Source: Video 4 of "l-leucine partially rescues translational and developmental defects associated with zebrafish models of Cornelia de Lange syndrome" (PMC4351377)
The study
The authors inject 1- to 2-cell zebrafish embryos with morpholinos to lower rad21, nipbla/b or smc3, which encode cohesin subunits or the cohesin loader, or with a random control morpholino. Embryos are raised in L-leucine, which stimulates the mTOR pathway, or in inactive D-leucine, each with 1 mM glutamine, and followed up to 5 days. The authors examine protein synthesis and development.

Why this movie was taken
It is one of a set of videos that the paper cites for its observations of the heartbeat. The view is a single panel in ordinary brightfield under a stereoscope, with no fluorescent marker; colours are natural colour and lighting. The file's caption does not give the morpholino, the leucine treatment or the embryo's age, so these are unsure. There is no printed clock, label or scale bar, and the frame interval is not stated.

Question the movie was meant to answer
Does the heart beat in this embryo, at what rate and how regularly, and what does the region around it look like?

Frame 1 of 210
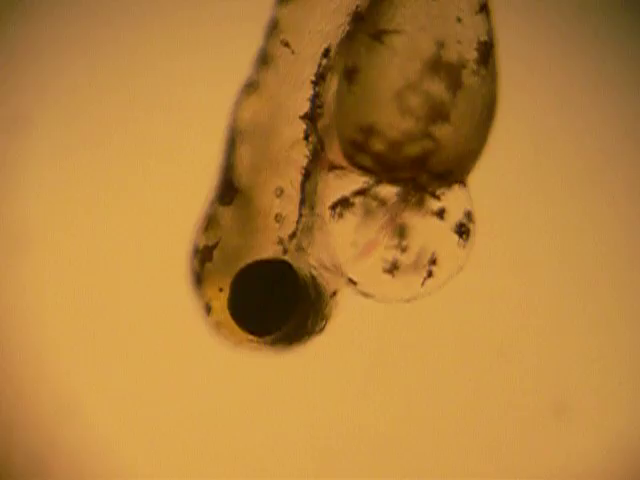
This zebrafish embryo, probably two to four days old given its fully pigmented retina, branched melanophores and paired otoliths behind the eye, is retaining fluid around its heart. The pericardial sac, normally a snug space between the jaw and the yolk, is ballooned into a clear sphere wider than the eye, with melanophores scattered over its thin wall. Inside, a faint reddish streak runs from the yolk side toward the throat. It is probably blood in a narrow, stretched heart, although I cannot separate atrium from ventricle.

In a healthy embryo of this age, venous blood crosses the yolk into the atrium, the looped ventricle pumps it to the gill arches, and pacemaker cells at the inflow drive two to three beats per second. Fluid collects when pumping is weak, vessels leak or salt and water balance fails, and swelling can then pull the heart straight. The large, dark yolk suggests that reserves remain.

Lowering cohesin or its loader alters gene expression and, in such models, protein synthesis, which L-leucine may partly restore through mTOR. This embryo's treatment is unknown, so the edema cannot be assigned to a cause. One frame cannot show beating; the coming frames will test whether the streak moves rhythmically.

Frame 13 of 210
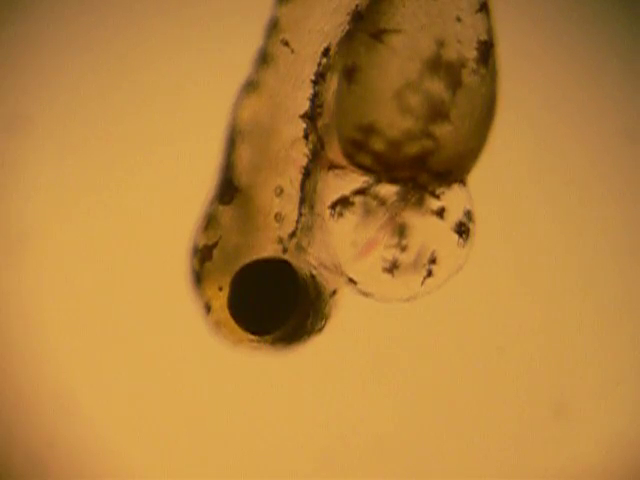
The heart does not visibly contract in these first frames. Its red cells stay in one thin, fixed column, denser toward the throat and paler toward the yolk. The throat-side part looks better defined after frame 1, but the colour there changes in small steps, as compressed video does, while the heart's outline stays put, so I do not read it as blood moving.

In two other embryos filmed for this study, one of them just as edematous, one beat lasts 11 or 12 frames. If the frame rate here is the same, this interval holds about one such beat, and blood should have left one chamber and filled the other.

The pericardial wall keeps its shape with its melanophores in place, so no stroke reaches it. The edema itself should not change over so few frames, because fluid balance works far more slowly than a heartbeat. A longer view is needed before calling the heart stopped.

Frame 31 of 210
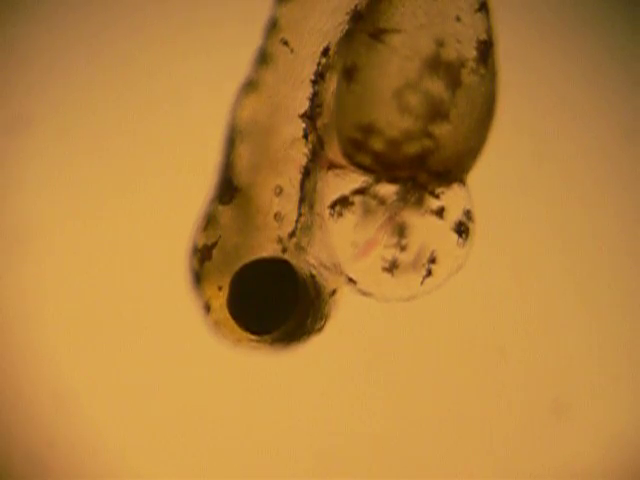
The heart still does not contract, and its blood stays where it was. The red cells keep the same two parts, a spindle toward the throat and a thinner line toward the yolk, and the slight changes in their tint between frames 13 and 31 come without any change in the heart's outline. The heart varies no more here than the head or yolk does.

The streak stays thin and nearly straight throughout, and no rounded chamber swells or collapses. In zebrafish with dioxin-induced heart failure, an elongated, tube-like heart accompanies pericardial edema and reduced blood flow (PMC3240621), and the shape here resembles that. A reddish patch also persists where the trunk meets the yolk, near the venous inflow. Blood may be standing upstream of the heart, although normal blood in a vein would look similar in a still view.

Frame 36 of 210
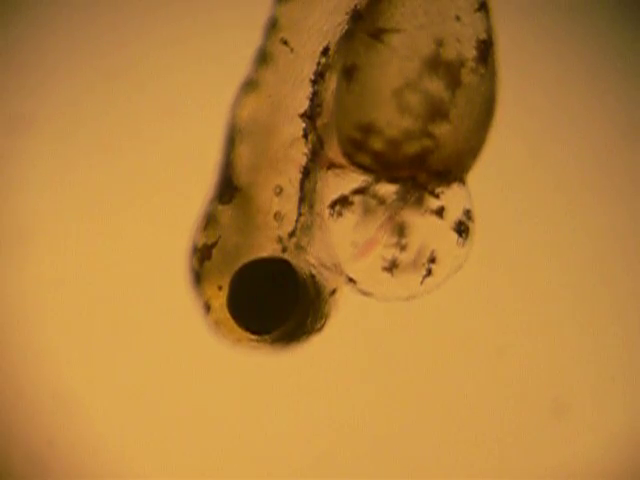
The heart shows no contraction over these five frames. The red cells stay in the same thin, nearly straight streak, still densest toward the throat, and the pericardial wall, its melanophores and the blood patch near the venous inflow also hold still.

Alone, this interval would not show that the heart has stopped. If one beat takes 11 or 12 frames, as in two other embryos of the set, five frames cover less than half of it, and the heart could be resting between beats. It does extend the stillness already seen over the previous thirty frames, during which a heart at that pace should have beaten more than twice.

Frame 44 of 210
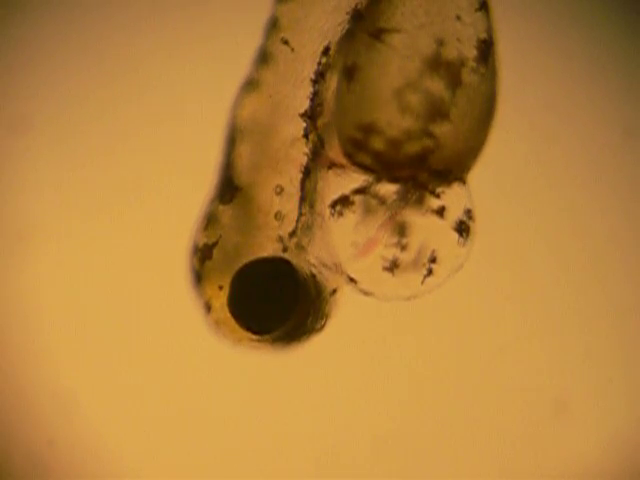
The heart does not beat here either, and no blood passes from its inflow side toward the throat. The column looks slightly drawn out around frames 39 and 40, but the whole view brightens abruptly at frame 40, so the lighting or exposure changed the faint red tint. The heart's edges do not move.

A ventricle ejecting blood would shorten or narrow and pale as it emptied, and the atrial side would then fill and redden. Neither step appears. The streak keeps its width and its place in the sac, and the blood near the venous inflow shows no surge. Transparent chamber walls could move unseen, but the blood they enclose would still be displaced, and it is not. The edema is unchanged.

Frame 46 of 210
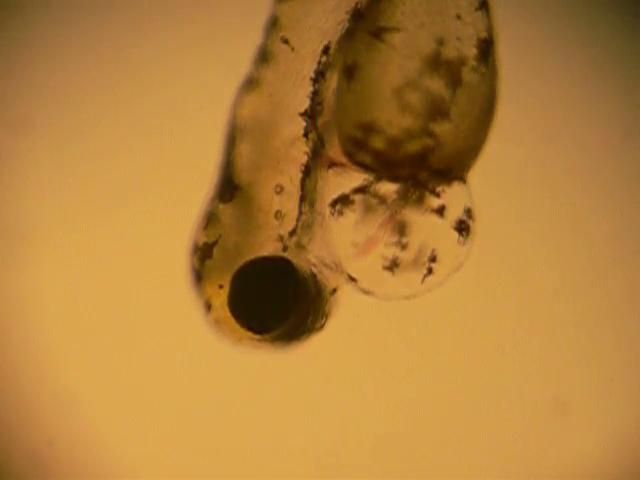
The heart does not contract over these two frames. The red cells stay densest at the throat-side end, and a thinner, paler line of blood continues toward the yolk. The streak's width and position, the pericardial wall and the blood patch near the venous inflow are all unchanged.

So short an interval probably covers only a small part of a cardiac cycle, so it adds little alone. It simply continues a run of more than forty frames in which the same blood has stayed in the same place.

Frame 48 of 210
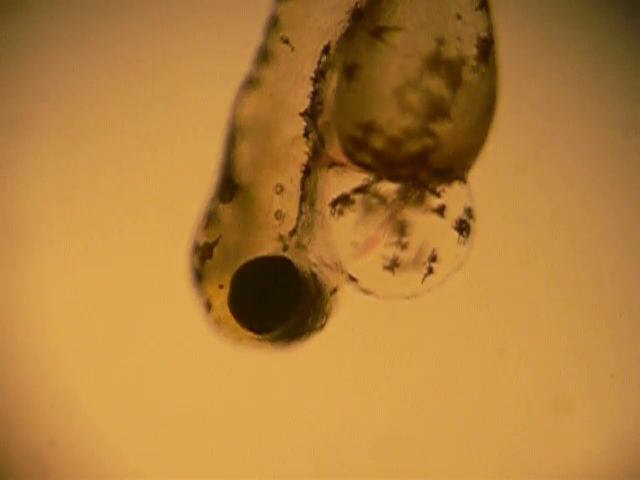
The heart shows no contraction over these two frames. The red cells still form a thin, nearly straight streak, densest toward the throat. The head, eye and otoliths stay in register with the heart, and the pericardial sac keeps its size. The blood patch near the venous inflow also persists, with no surge toward the heart.

With no surge at the inflow and no change along the column, nothing suggests that blood is entering or leaving the heart, although two frames would cover only a fraction of a beat.

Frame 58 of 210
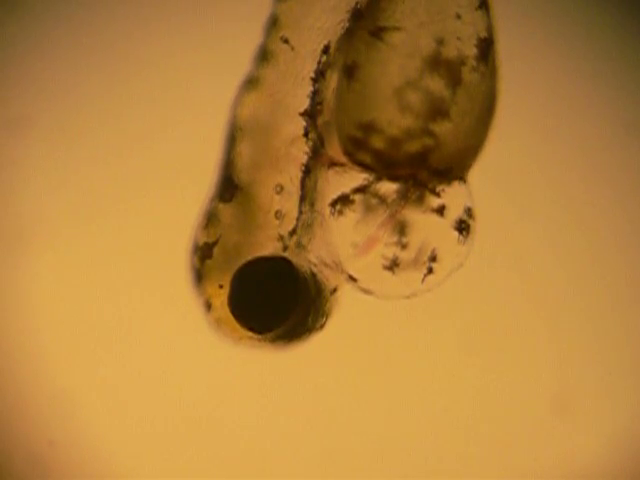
The heart stays still while the whole embryo drifts slightly. Head, yolk and sac slide together by about a fiftieth of the eye's diameter and partly return, without the column moving against the sac around it. A heartbeat would do the opposite, moving the heart against its surroundings. The drift is therefore probably a nudge of the dish or stage rather than cardiac motion.

The red column looks slightly longer around frames 51 to 53 and more compact at 55 and 56, but the whole view also brightens in steps at about frames 49, 52 and 56, which is enough to alter so faint a tint. No chamber swells or collapses, and the blood near the venous inflow shows no surge. Blood that stays put along the whole heart is not being pumped. The edema is unchanged.

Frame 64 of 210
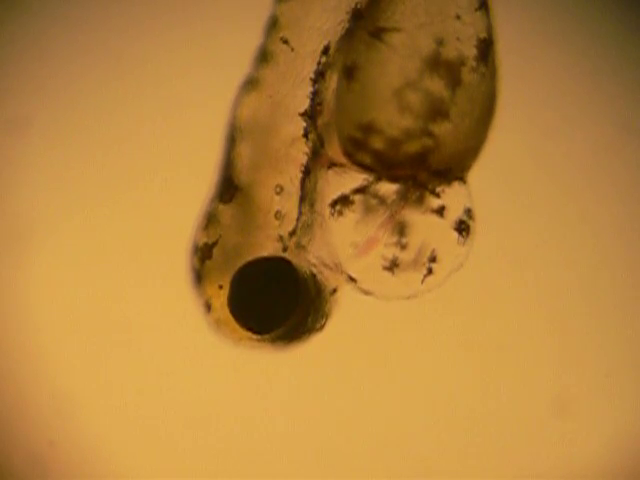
The heart does not fill or empty over these six frames. The red cells keep their throat-side spindle and the thin line back toward the yolk, and nothing separates the heart's behaviour from that of the motionless head.

The streak keeps its width and position, and no chamber wall moves inward. A contracting myocardium would have to shift the blood it encloses, even if the wall itself were too clear to see, and this blood stays in place. The venous-side patch and the edema are unchanged, so no surge of flow points to pumping upstream either.

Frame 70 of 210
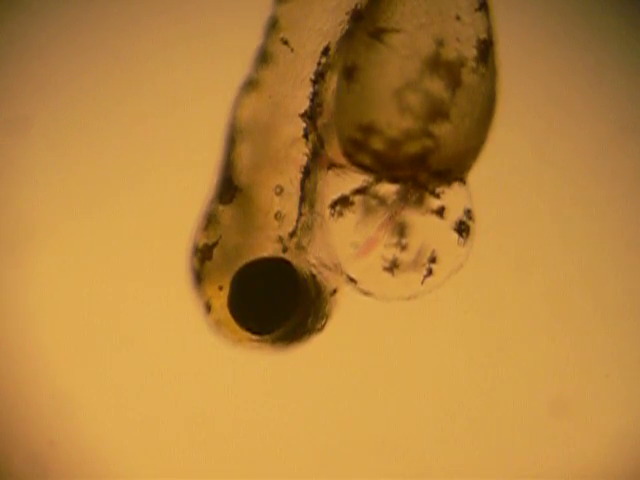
The heart makes no beat over these six frames. The throat-side red cells remain a compact spindle, with a thin line of blood still leading back toward the yolk, and no intermediate frame shows blood advancing along it or a chamber wall moving inward.

The heart therefore remains a narrow, nearly straight, blood-containing tube. Blood near the venous inflow shows no surge, and the distended pericardial sac keeps its outline, so neither gives independent evidence of ejection. After 70 frames, about six beats' worth at the pace of two other hearts in this set, standing blood is becoming a better explanation than a pause between beats.

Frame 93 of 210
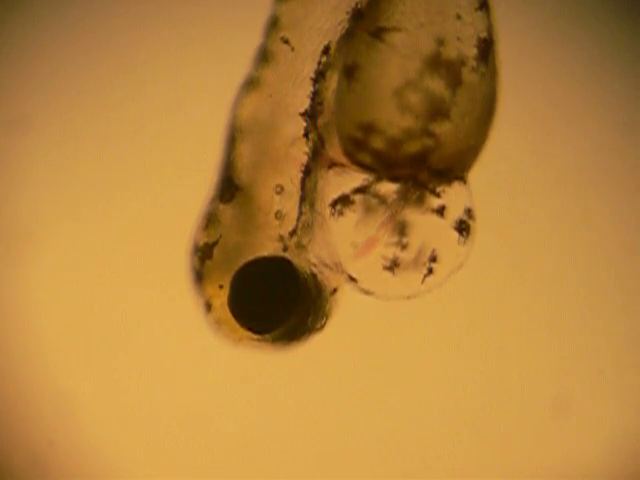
The heart still does not contract over these 23 frames, a stretch that would hold about two beats at the pace of other hearts in the set. The throat-side spindle and the thin yolk-side line keep their shapes and positions. Their slight differences in tint, for example between frames 85 and 93, bring no movement of the heart's edges, so they do not show blood passing from one chamber to the other.

No chamber swells or collapses, and the blood near the venous inflow shows no surge. A slow or irregular heart would still displace blood each time it contracted, and the interval shows no such event. This favours a heart at standstill over one with low output, although contractions too small to move visible blood remain possible. The edema persists unchanged.

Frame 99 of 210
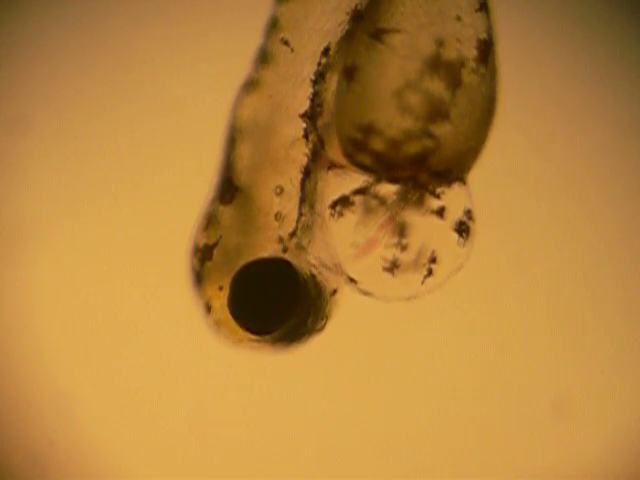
The heart remains still through these consecutive frames. The red cells keep the same throat-side spindle and the same thin line toward the inflow from 93 to 99. The line looks a little clearer in some frames, but the colour changes in steps while the outline of the column does not move, so no blood is seen entering the ventricle or leaving the atrial side.

Frame-by-frame comparison also tests a fast heartbeat. A heart contracting every few frames would alternate between two shapes, and this one shows a single shape throughout. No chamber wall moves inward, the venous-side blood does not surge, and the edema is unchanged.

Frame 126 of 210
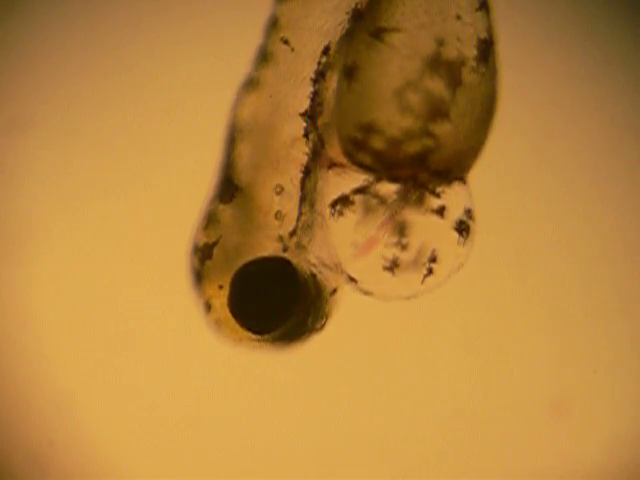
The heart keeps its blood in the same narrow, nearly straight column across these 27 frames, with no beat. The red cells stay densest at the throat side, probably in the ventricle, and a paler line leads back toward the yolk. Small differences in the column's tint do not repeat and come without movement of its edges.

This stretch would hold more than two beats at the pace of other hearts in the set, and a much faster rhythm would appear as alternation between neighbouring frames. Neither occurs, so the stillness is unlikely to come from catching a beating heart always at the same phase.

What persists is the heart's narrow, stretched form and the distended sac. Neither the sac wall nor the blood near the venous inflow pulses. Blood that neither advances nor returns fits a heart that is not pumping.

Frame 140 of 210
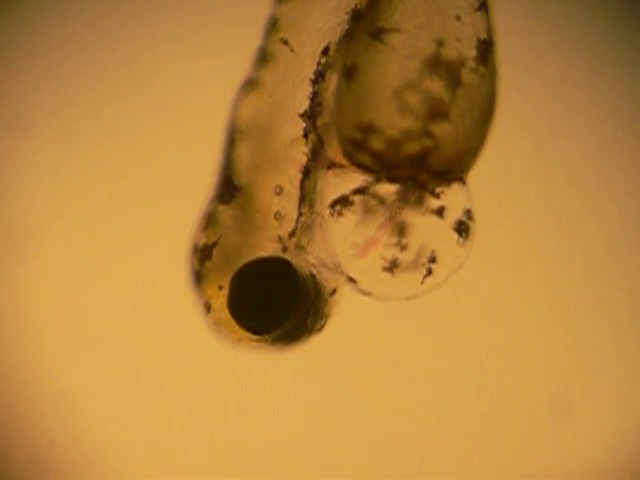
The heart does not contract over these 14 frames, and its blood does not shift along its length. The throat-side spindle and the thin line toward the inflow stay in register with the melanophores around them. The embryo as a whole slides very slightly near frame 130, carrying head, yolk, sac and heart together, so this drift does not come from cardiac contraction.

The interval is a little longer than one beat of other hearts in the set, yet the probable ventricle neither shortens nor pales and the atrial side does not redden. The pericardial wall and the blood near the venous inflow show no pulse. The edema persists, and the heart lies in it without stirring the fluid enough to move the sac wall.

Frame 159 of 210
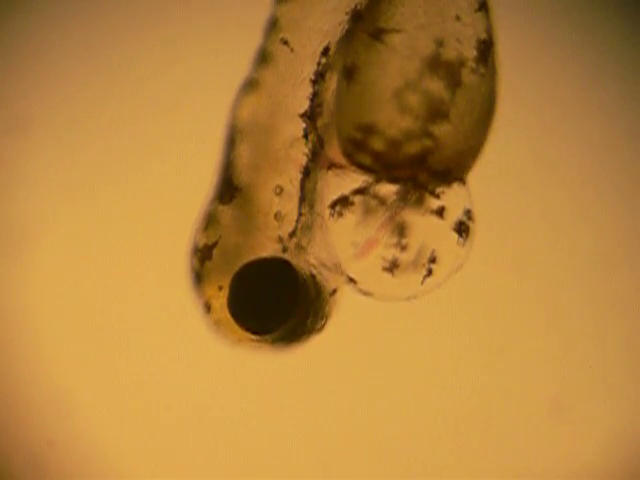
The heart completes no beat over these 19 frames. The red cells stay in the same narrow, nearly straight column, densest in the throat-side spindle, with no blood travelling along it.

The pericardial wall gives a separate test, because its melanophores are sharp, dark landmarks. They keep their spacing even on the side farthest from the throat, so no stroke large enough to move the wall appears. A small stroke could be absorbed by the fluid around the heart, but it would still have to displace the blood inside the heart, and that blood is stationary. The blood near the venous inflow persists without a surge. A heart at standstill fits both observations best, with contractions too small to see as the remaining alternative.

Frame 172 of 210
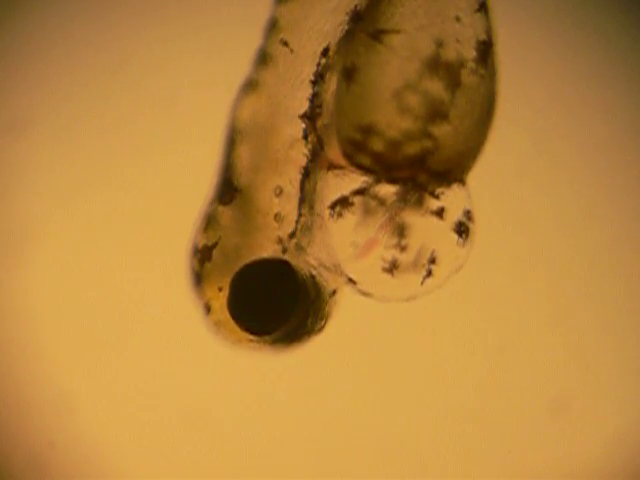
The heart holds its blood in the same place at both ends of this interval and does not beat between them. A short, dense throat-side spindle and a thinner line toward the yolk are present at 159 and at 172, and the inflow side has not emptied.

The melanophores of the pericardial wall keep their spacing and its outline stays round, so no stroke reaches the wall. The eye, otoliths and venous-side blood patch do not pulse either. A narrow heart holding standing blood fits best. The spindle probably marks blood left in the ventricle and the line blood in the stretched atrial side, since both sit where a straightened heart would place them, but the chamber walls are too clear to confirm this. The edema persists, and its cause remains unassigned.

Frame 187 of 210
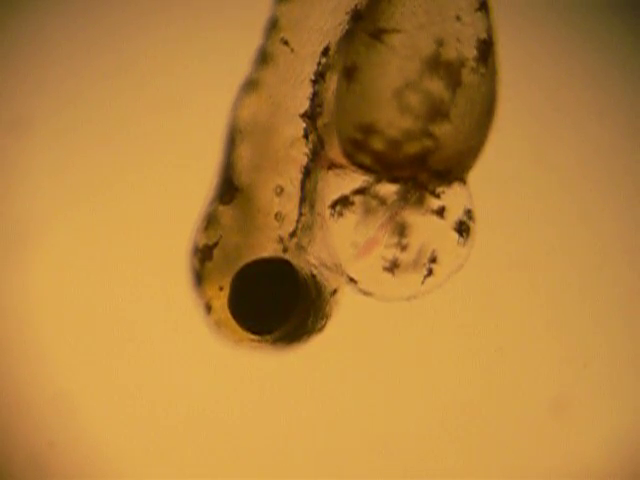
The heart again shows no beat over these 15 frames. The red cells remain in one narrow column, densest in the probable ventricle, with a line tapering toward the yolk, and the tint varies no more than that of motionless tissue.

The column neither drains nor refills. A heart with a small stroke would leave most of its blood behind, but each contraction would still make the column's edges move in and out, and these edges do not. Blood standing in a heart that does not contract is therefore the simpler reading. The melanophores on the distended sac hold still, and the venous-side blood patch persists without a surge.

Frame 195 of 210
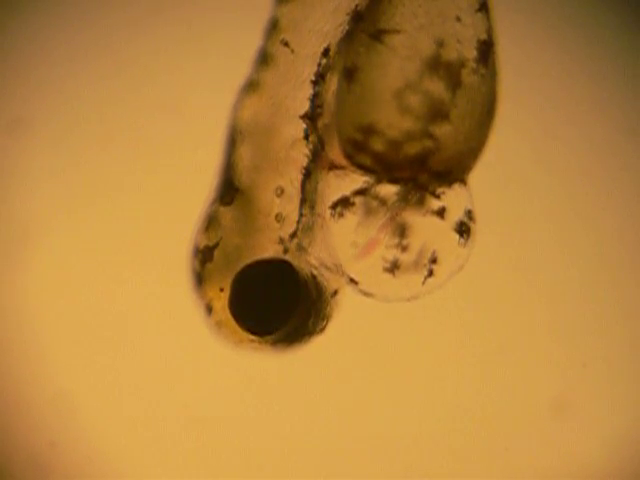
The heart completes no contraction here, although neighbouring moments can be compared closely. The red cells keep the throat-side spindle and the tapering line toward the yolk from 187 to 195, and no blood moves back and forth between the atrial side and the probable ventricle.

The embryo shifts very slightly as a unit, with head, yolk and sac moving together, so this is not a cardiac pulse. With so little time between moments, a stroke would be hard to miss, yet the column never empties and the melanophores on the sac wall keep their places. That favours standing blood over pumping. The edema and venous-side blood patch are unchanged.

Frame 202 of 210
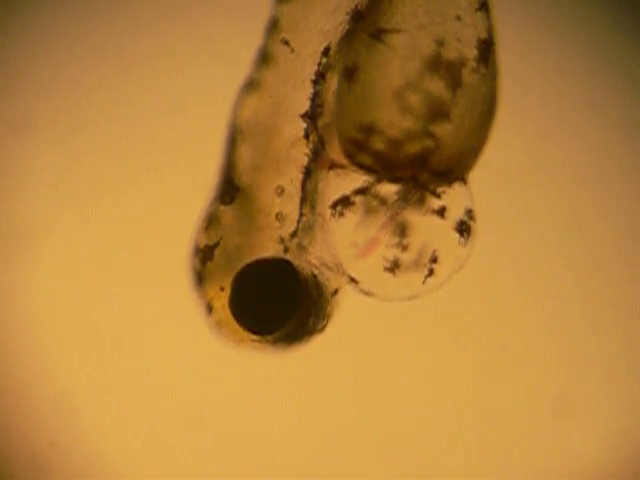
The heart again completes no beat. The red cells stay in the narrow column, densest in the probable ventricle. The column does not drain, the sac's melanophores do not pulse, and the venous-side blood does not surge, so the blood still appears to be standing.

The head and trunk remain translucent, with no spreading opacity that would suggest widespread tissue death. That does not prove circulation, because zebrafish embryos can survive for several days without it (PMC7554775), when oxygen diffuses in through the skin. A heart that is not pumping could therefore coexist with this intact-looking body and persistent edema.

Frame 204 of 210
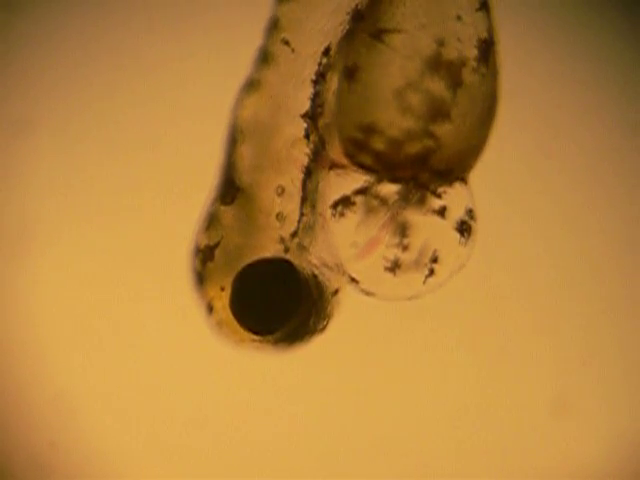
The heart makes no beat I can follow over these two frames. The red cells stay in the same narrow column, densest in the probable ventricle. The throat-side patch looks pale and a little blunt at frames 202 and 203, then slightly slimmer and better outlined at 204. A ventricle narrowing as it contracts could do this, but so could a change in compression, because otoliths and pigment cells also look marginally crisper at 204. I therefore do not count it as ejection.

The line of blood toward the yolk neither fills nor empties, and the venous-side patch shows no surge. The sac wall and its melanophores keep their places, and the head stays still. So short an interval fits a pause, a tiny stroke or standing blood equally well, and gives no rate.

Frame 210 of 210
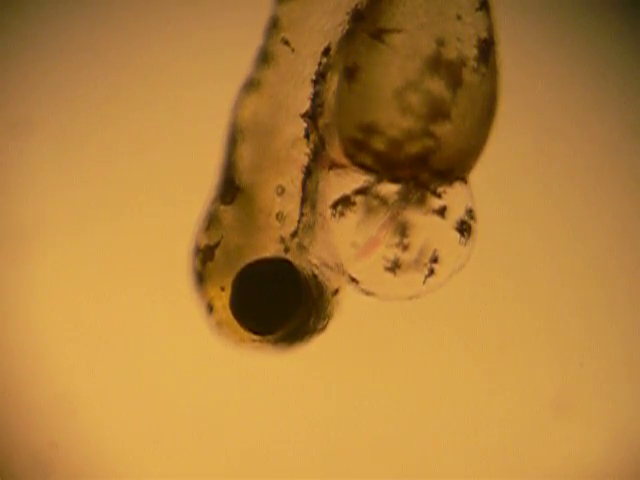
The heart ends the movie without a beat. The red cells stay in the same narrow column, no blood advances from the inflow side, and the sac wall and venous-side patch do not pulse. At the pace of two other hearts in this set, one of them in an equally edematous embryo, the movie should have held 18 to 20 beats if the frame rate is the same. A third embryo's narrow, stretched heart, which barely contracts, still gives a regular pulse about every 26 frames. Nothing similar appears here.

The simplest reading is cardiac standstill with blood left inside. Contractions much smaller than about a hundredth of the eye's diameter could escape notice, so arrest is likely rather than proven. The thin, nearly straight heart lies in a fluid-filled sac throughout. Loss of pumping could cause such edema, and edema could in turn stretch the heart, but the movie cannot say which came first. With morpholino and leucine treatment unknown, neither cohesin loss nor mTOR stimulation can be credited here.

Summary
In a healthy zebrafish embryo, venous blood crosses the yolk into the atrium, the looped ventricle drives it to the gill arches, and pacemaker cells at the inflow set the beat. Here, from frame 1 to frame 210 (no clock or frame interval), the heart is a thin, nearly straight tube stretched between yolk and throat, inside a pericardial sac distended by clear fluid. It does not visibly contract at any point. Its red cells stay as a spindle at the throat-side end, probably in the ventricle, with a thinner line toward the yolk. Slight changes in their tint follow lighting and compression steps, without movement of the heart's edges. The blood patch near the venous inflow never surges. The edema stayed throughout, as expected for fluid balance, which works more slowly than beating. Loss of pumping could cause edema, and edema could stretch the heart and limit filling; the movie cannot say which came first.

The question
Mostly answered. No heartbeat can be detected, so there is no rate or regularity to report. The heart varies no more than the head or yolk, once a slow drift of the whole embryo is allowed for. Two other embryos in the set, one of them equally edematous, show regular beats every 11 to 12 frames, and a third, with a similarly stretched heart, shows a very weak beat about every 26 frames. If the frame rate is shared, this movie should have held about 8 to 20 beats. Cardiac standstill is therefore the likeliest reading, although contractions much smaller than about a hundredth of the eye's diameter could be missed. The region around the heart is clear: severe pericardial edema, a narrow, stretched heart, and blood in both the heart and the venous inflow. With the morpholino, leucine treatment and age unknown, the phenotype cannot be assigned to cohesin loss or mTOR stimulation.

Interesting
An equally swollen embryo in the same set still has a vigorously moving heart, with a regular beat. Edema alone therefore need not stop a heart, and this embryo may have an additional defect in the myocardium or its pacemaker, which is my guess. Calcium imaging of the heart would separate a pacemaker that is silent from muscle that is excited but cannot contract.

The heart looks stretched and poorly looped. In zebrafish exposed to dioxin, a tube-like heart accompanies edema and reduced blood flow (PMC3240621), but here this could be a primary defect in heart development or a result of the swelling. I am fairly sure of the shape, but not of its cause. Imaging a myocardial reporter such as myl7:GFP from before edema begins would show which comes first.

The blood is visibly red in the heart and near the venous inflow, so some hemoglobin-bearing red cells formed. Blood probably reached the heart by flow, which would mean that it beat earlier and later stopped, but it could also have seeped in. The film shows only the end state. Following gata1:DsRed red cells from the onset of circulation would show whether and when flow ceased.

